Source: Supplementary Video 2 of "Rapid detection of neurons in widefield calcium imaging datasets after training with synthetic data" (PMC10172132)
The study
The authors developed DeepWonder, a neural network pipeline trained on simulated recordings, intended to separate neuronal calcium signals from background in one-photon widefield movies of mouse brain. They test it on a hybrid microscope that alternates widefield and two-photon imaging of the same field.

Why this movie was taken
It is part of the validation against two-photon imaging, which serves as the reference. Mice with a cranial window were head-fixed and kept awake; neurons express the calcium indicator GCaMP6f (brighter when calcium rises). The mouse line, brain region and depth of each example are not stated. Two rows show two examples from different animals. In each row: left, raw widefield; middle, the same widefield movie after DeepWonder processing; right, two-photon. All are greyscale. In the hybrid system each modality was recorded at 15 Hz, interleaved. The printed clock runs from 0 to 132 s. Scale bars 50 µm.

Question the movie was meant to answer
How do the structures and brightness changes in the processed widefield movie compare with those in the raw widefield and two-photon movies of the same field?

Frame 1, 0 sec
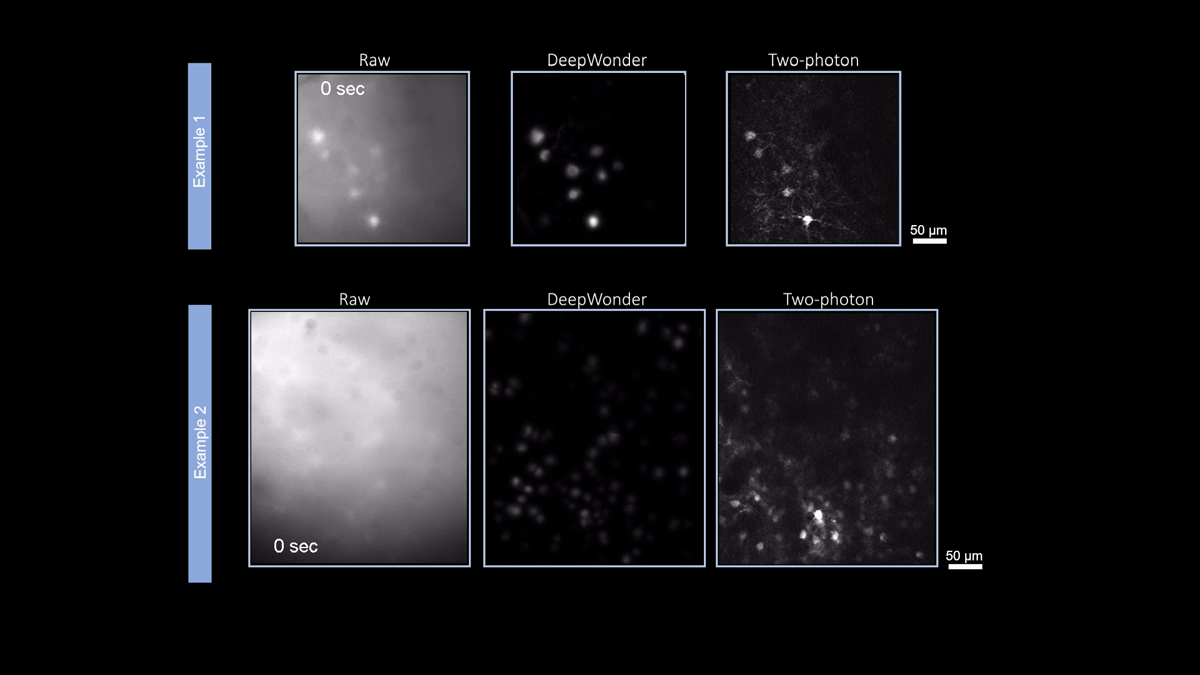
Two patches of awake mouse brain hold neurons expressing GCaMP6f. When such a neuron fires, voltage-gated channels admit calcium, which binds the indicator and brightens the soma within tens to hundreds of milliseconds. Pumps and buffers then clear it, so the signal fades over roughly a second, longer after bursts. In widefield, light from dendrites, axons and cells above and below the focal plane, scattered by tissue, adds to each soma's signal; two-photon excitation is largely confined to the plane. The test is whether the cells and transients DeepWonder recovers are those of real neurons.

At the start, a single frame cannot separate firing from high resting calcium or strong expression. In Example 1 a sparse group of somata is bright, and two-photon shows the brightest extending branching processes, probably dendrites, through a fine neurite mesh. Raw widefield shows several of these somata in haze; DeepWonder retains compact somata and removes most of the mesh. Example 2 is more densely populated: the haze hides nearly every cell, while DeepWonder shows dozens of dim somata. Two-photon has a much brighter cluster that DeepWonder does not show as equally bright, so relative brightness differs between the methods, perhaps through differing depth sampling or display scaling.

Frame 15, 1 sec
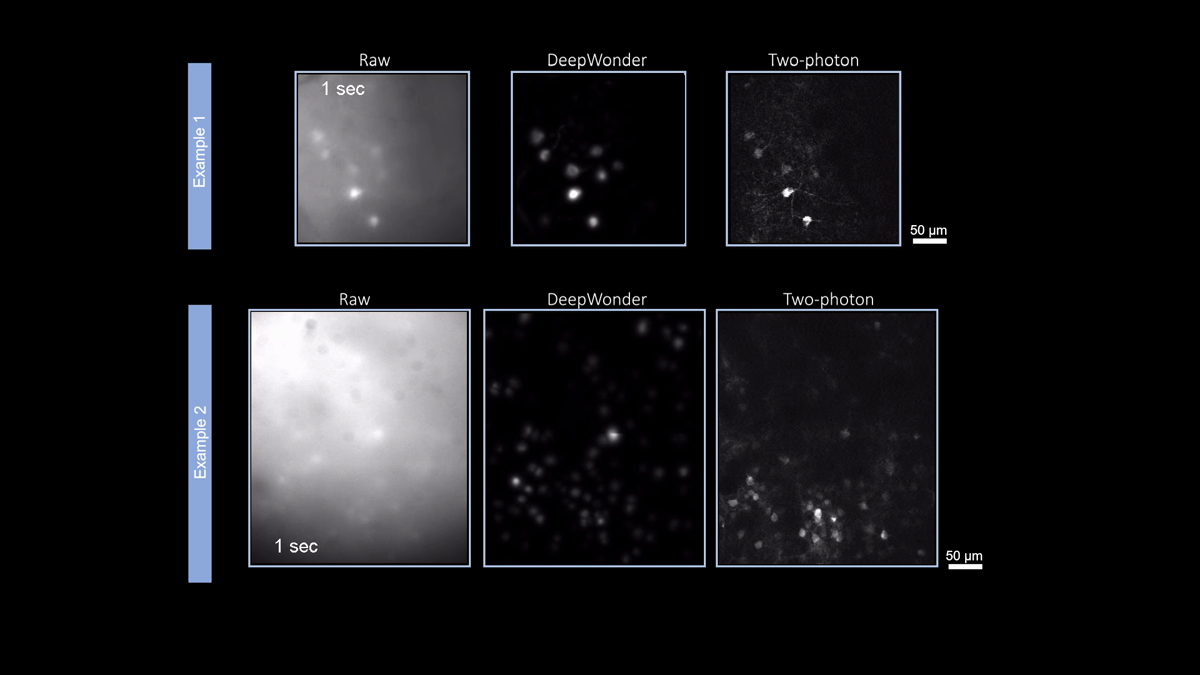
In Example 1, activity passes from one set of neurons to another. A soma just above the brightest cell climbs over most of a second, more like a train of spikes than a single one, and two-photon shows its radiating processes brightening too, probably as back-propagating spikes admit calcium into dendrites. Meanwhile the upper-left neuron dims, and the lowest cell loses signal from its processes while its soma stays bright; thin dendrites, with more membrane per volume, probably clear calcium sooner. So part of their initial brightness was a decaying transient. DeepWonder reproduces the somatic rise and declines, but not the dendrites.

In Example 2 a central neuron brightens in DeepWonder and raw, with a fainter rise in a soma at the matching two-photon position, so the event is probably real but sampled differently in depth. A second cell, lower left, also brightens in both DeepWonder and two-photon. The raw haze rises overall while two-photon neuropil falls, mostly within the first second. That fall may be residual calcium clearing or the recording settling, so it does not show that the haze comes only from outside the plane; DeepWonder excludes the haze.

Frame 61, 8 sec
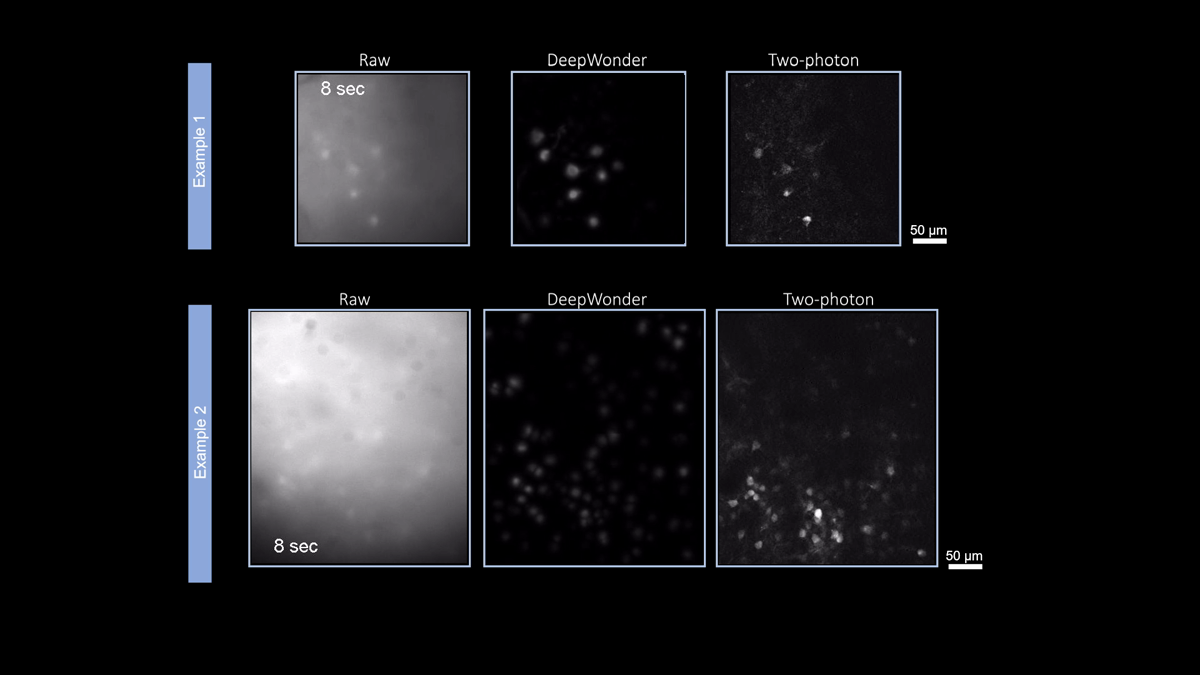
In Example 1, the burst winds down. The neuron with radiating processes peaks at about 2–3 s, then loses half its two-photon signal over almost 4 s and continues to fade in all three views. That exceeds the usual decay of a single GCaMP6f transient, so firing probably tapered. Its dendrites fade from two-photon while its soma remains visible, supporting faster dendritic clearance. The upper-left neuron almost disappears from raw and two-photon. DeepWonder still shows it, but at a steady resting level reached sooner than in the other two views; a visible soma there therefore does not by itself mean continued firing, and DeepWonder shortens the transient's tail.

In Example 2, the central cell fades as the lower-left one peaks at about 4 s, together with a cell toward the middle. Near 5–6 s a soma in the dense cluster rises in both DeepWonder and two-photon. By 8 s it is back near rest in DeepWonder but still very bright in two-photon, so onset agrees better than decay. The raw haze rises, then falls, consistent with waning diffuse neural activity, though blood-flow changes could contribute; DeepWonder largely excludes it.

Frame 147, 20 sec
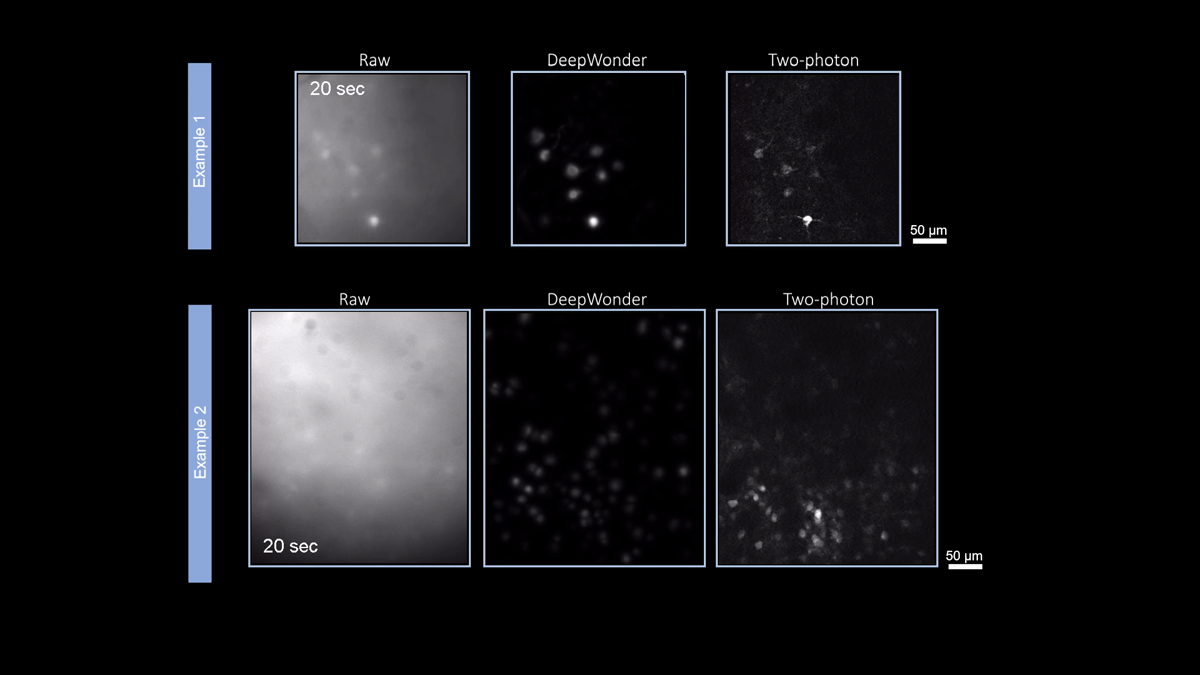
In Example 1, the lowest neuron fires repeatedly, near 9, 13, 17 and 19 s. By 20 s its soma is bright in all three views, and two-photon shows its processes lit once more. Their return with somatic activity supports the earlier reading that back-propagating spikes carry calcium into dendrites. The process signal halves in under a second while the soma stays bright, again fitting faster dendritic clearance. The upper-left neuron has a briefer event near 14 s, clear in all three views. The neuron just above the lowest one is quiet: it dims in raw and two-photon while DeepWonder holds it at its resting level, which looks conspicuous without reporting activity.

In Example 2, firing remains sparse and staggered. Different somata peak at about 10, 11–12, 14 and 17 s with matching two-photon brightening, including dense-cluster cells at 11 and 14 s and the right-edge cell at 17 s. A left-central cell near 12 s is plain in raw and DeepWonder and has a clear two-photon counterpart too. The upper-left haze swells around 10–12 s, then subsides, probably reflecting diffuse population activity; DeepWonder mostly rejects it.

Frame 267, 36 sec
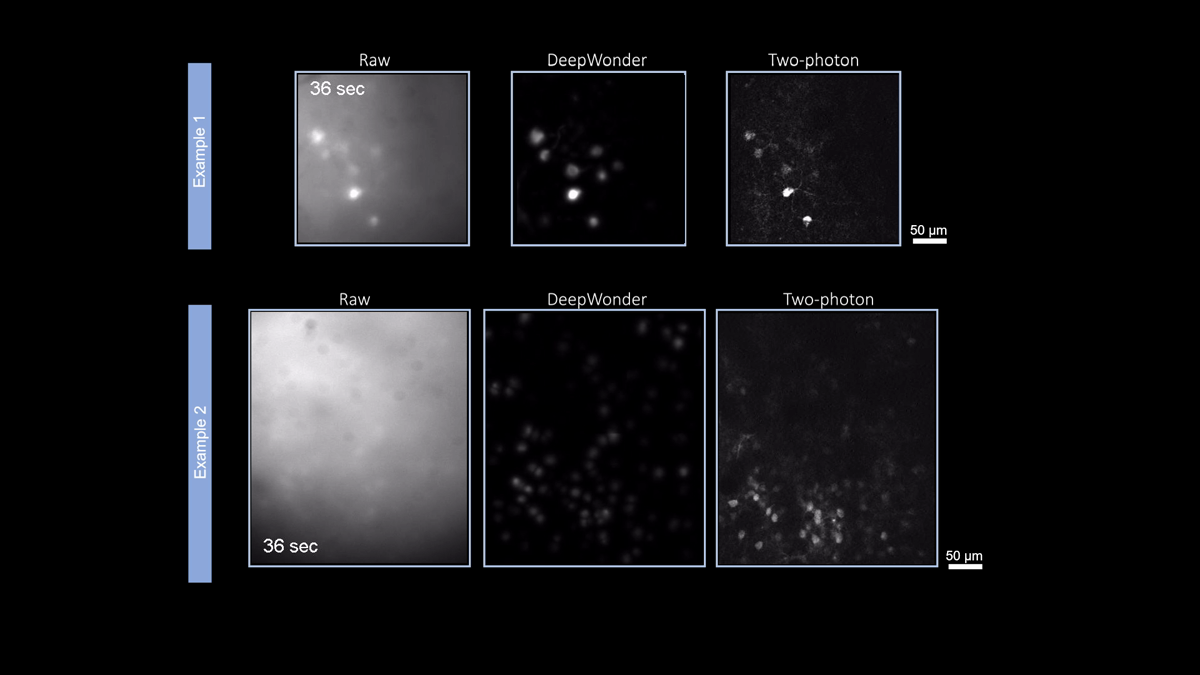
In Example 1, neurons that had mostly fired separately become active together. The lowest cell's burst decays, its upper neighbour fires clearly at about 26 s and the lowest cell again at 27 s, then the right-central cell briefly near 28 s. After only a small upper-left event near 30–31 s, a sequence begins: the lowest cell rises first at about 32.5 s, its upper neighbour and the upper-left cell about half a second later, and the central cell last at 33.5 s. Two-photon shows branching processes and neuropil lighting up too. Shared synaptic input or a change in arousal or movement could recruit them, but neither is measured. By 36 s the central cell has faded while the lowest cell's upper neighbour is brighter still, suggesting it kept firing. DeepWonder follows these somatic differences but omits most processes. The lowest cell dims in raw and DeepWonder faster than in two-photon, where its soma reaches the display limit.

In Example 2, a left-side cell fires near 22 s, a lower-left cell at 25 s and the right-edge cell at 28 s, all with two-photon matches. Near 32–34 s the haze swells and several scattered cells fire close together, a brief break from the staggered pattern.

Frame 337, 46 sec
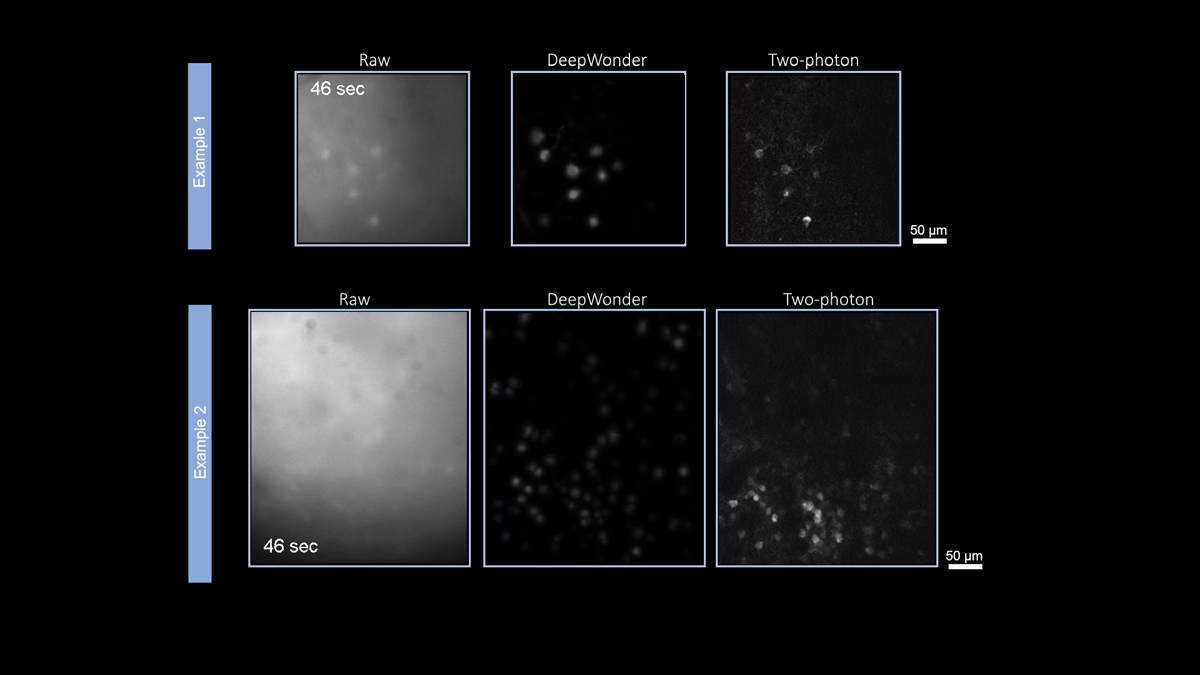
In Example 1, the shared activity unwinds cell by cell. The upper-left neuron loses most of its signal by about 39 s, whereas the lowest cell's upper neighbour fades over about 8 s, too slowly for one GCaMP6f transient and more slowly than its own briefer event at 26 s, so its firing probably tapered. The right-central neuron fires briefly near 39 s in all three views, and the lowest cell again near 42 s, showing that cells still act independently. By 46 s the upper-left soma is nearly lost from raw and two-photon; DeepWonder shows it at its unchanging resting level, having dropped there sooner.

In Example 2, cells at the bottom of the dense cluster brighten near 38–39 s, a lower-left cell near 40 s and its neighbour with a second dense-cluster soma near 42 s, all in both DeepWonder and two-photon. The right-edge cell fires again at 40–41 s, dimmer on the two-photon display but with the same time course. At 43 s a central source brightens in raw and DeepWonder with a faint two-photon match. Its raw and two-photon signals both outlast the DeepWonder one, so DeepWonder cuts the decay short. By 46 s most of these events have subsided.

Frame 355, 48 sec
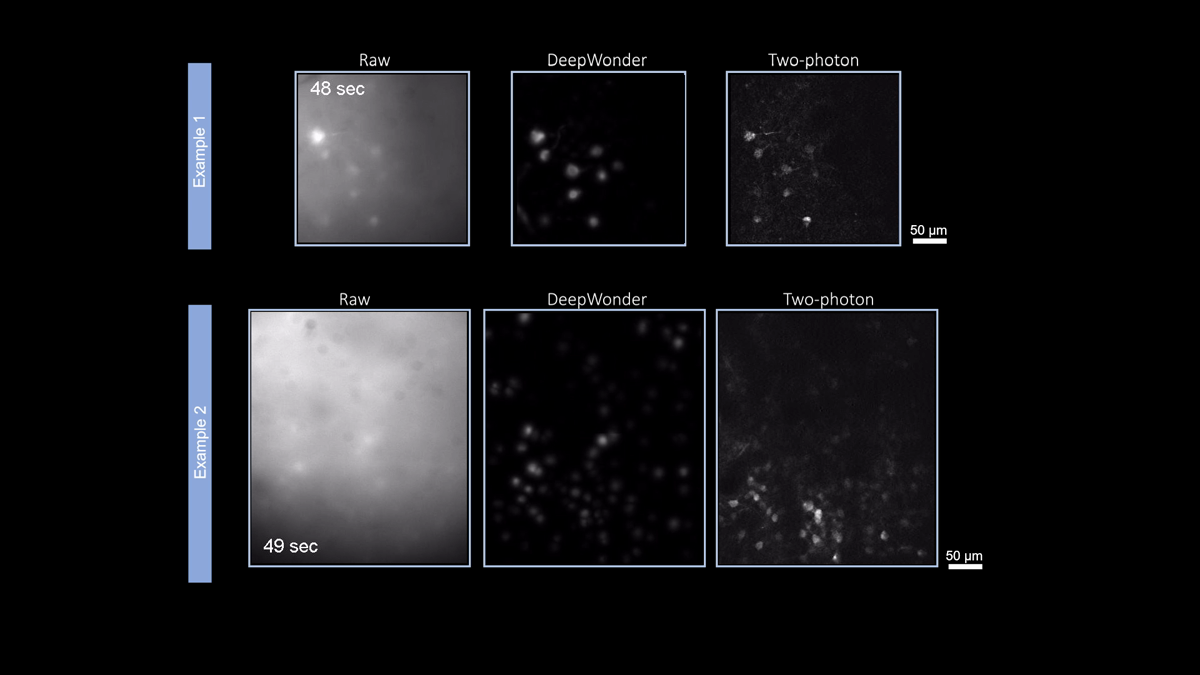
In Example 1, the upper-left neuron fires a strong new burst. It is faint in raw at 47 s and then brightens over about a second, too long for one spike's GCaMP6f rise, so several spikes probably summed. Raw and two-photon also show a thin, straight process lighting up beside its soma, consistent with calcium entry during spiking. DeepWonder follows the somatic rise, to more than twice its resting level, but omits this process; the faint curved trace it shows nearby arises by the neighbouring lower soma and does not change with the burst. A dim lower-left cell brightens slightly earlier, in DeepWonder as well as two-photon, while most neighbours stay quiet.

In Example 2, a central source brightens from 47 s, followed by left-side cells at about 48 s, in raw and DeepWonder with only faint two-photon matches, probably because they lie mostly outside its plane. Conversely, some cells near the dense cluster and lower border brighten in two-photon with little DeepWonder response, so DeepWonder misses some activity.

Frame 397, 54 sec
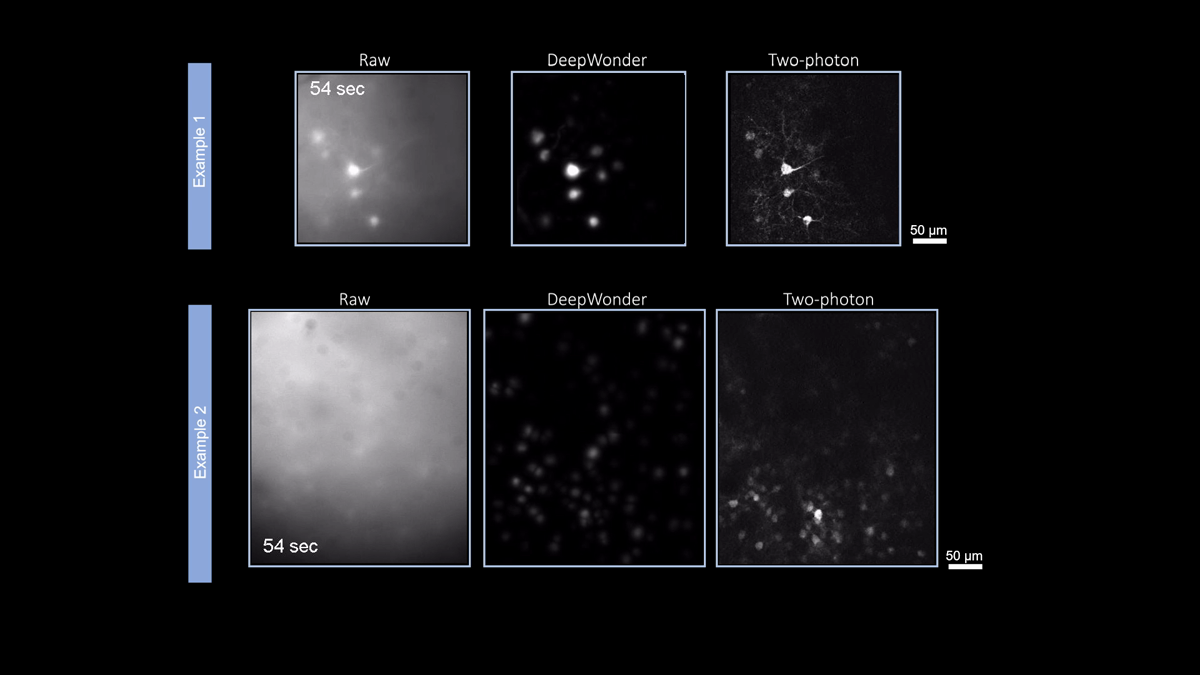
In Example 1, the upper-left neuron's burst has mostly decayed by about 52 s, and a second round of group activity then builds in sequence. The right-central neuron fires briefly near 50 s in all three views. The lowest cell rises first, just after 53 s, with its processes lit in two-photon; the central neuron and its lower neighbour follow about half a second later, and the upper-left cell begins to rise at about 54.4 s. As in the episode near 33 s, the lowest cell leads and neuropil brightens with the somata, which again suggests shared input or a state change, though neither is measured. The central cell's thick process, probably a main dendrite, fills with calcium in raw and two-photon; DeepWonder captures the somatic flare but largely removes that process.

In Example 2, a right-side cell fires near 50–51 s in DeepWonder with a clear two-photon match. An upper-right cell near 50 s, a left-side cell near 50 s and a central one near 52 s also have matches, but faint ones, as expected if they lie mostly outside that plane. By 54 s these fade as the raw haze dims, while the brightest dense-cluster soma is high in two-photon with only a small DeepWonder rise.

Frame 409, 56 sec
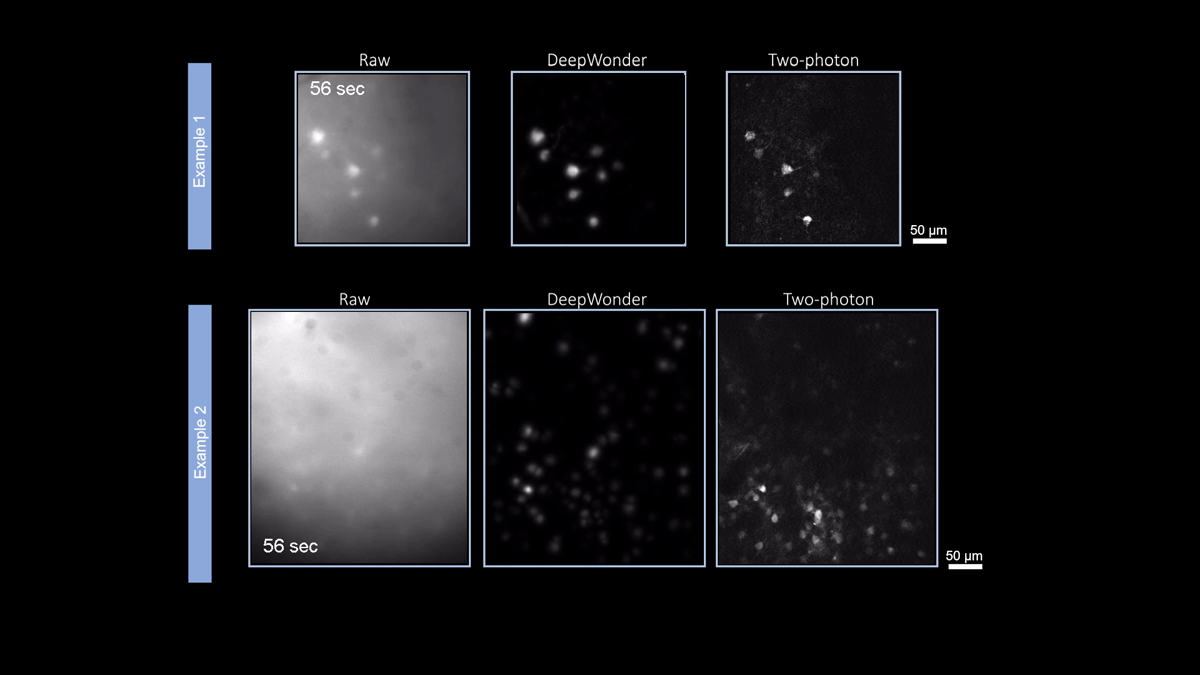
In Example 1, the group activity breaks up and the upper-left neuron becomes the last to peak. The central cell's flare halves over about 2 s. Its thick process and the surrounding neuropil fade from two-photon faster, the process halving in well under a second, again fitting quicker calcium clearance from thin processes. Its lower neighbour dims too. Meanwhile the upper-left soma climbs steeply to about 55.5 s in all three views, roughly tripling in two-photon, and stays high to 56 s. It began rising about 0.7 s after the central cell, so its firing overlaps with the group but lags it. DeepWonder follows this handover between somata.

In Example 2, a cell at the top edge brightens from about 55 s in DeepWonder, with local brightening in raw but only a faint two-photon counterpart, probably because it lies mostly outside that plane. By 56 s a lower-left cell fires in both DeepWonder and two-photon, a stronger match. The raw haze swells again, consistent with diffuse neural activity or a blood-flow change; DeepWonder mostly excludes it.

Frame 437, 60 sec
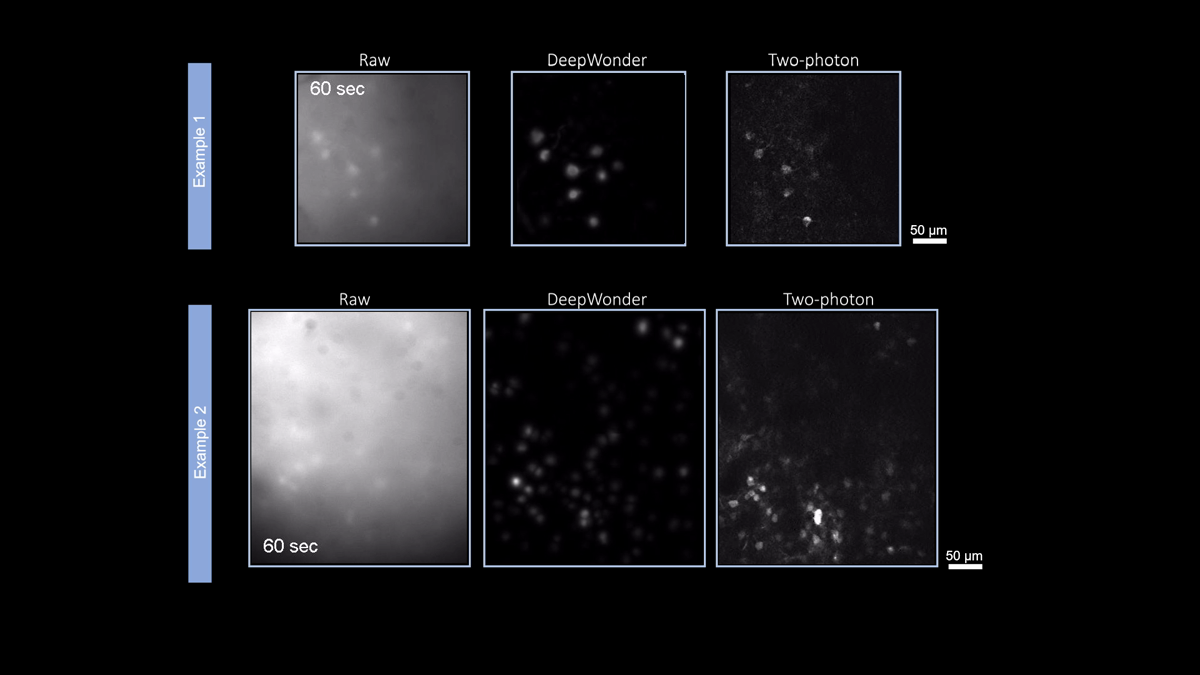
In Example 1, the upper-left neuron's burst ends and the group falls quiet. Its soma and the central one lose most of their raw signal by about 58–59 s, as pumps clear calcium faster than any remaining spikes admit it. Two-photon somata dim too, although the lowest cell stays fairly bright. DeepWonder follows both declines; the upper-left soma that it still shows clearly has returned to its usual resting level.

In Example 2, firing passes between neighbours. The lower-left cell fades after 58 s while the cell beside it rises through 60 s, in both DeepWonder and two-photon, so the method separates closely spaced somata. An upper-right cell fires at about 59 s with a small two-photon match, and a dense-cluster cell brightens near 59 s in all three views, a better agreement there than before. A left-side cell peaking near 57 s is clear in raw and DeepWonder and faint in two-photon, so it probably lies mostly out of that plane. The raw haze swells by 60 s; DeepWonder excludes it.

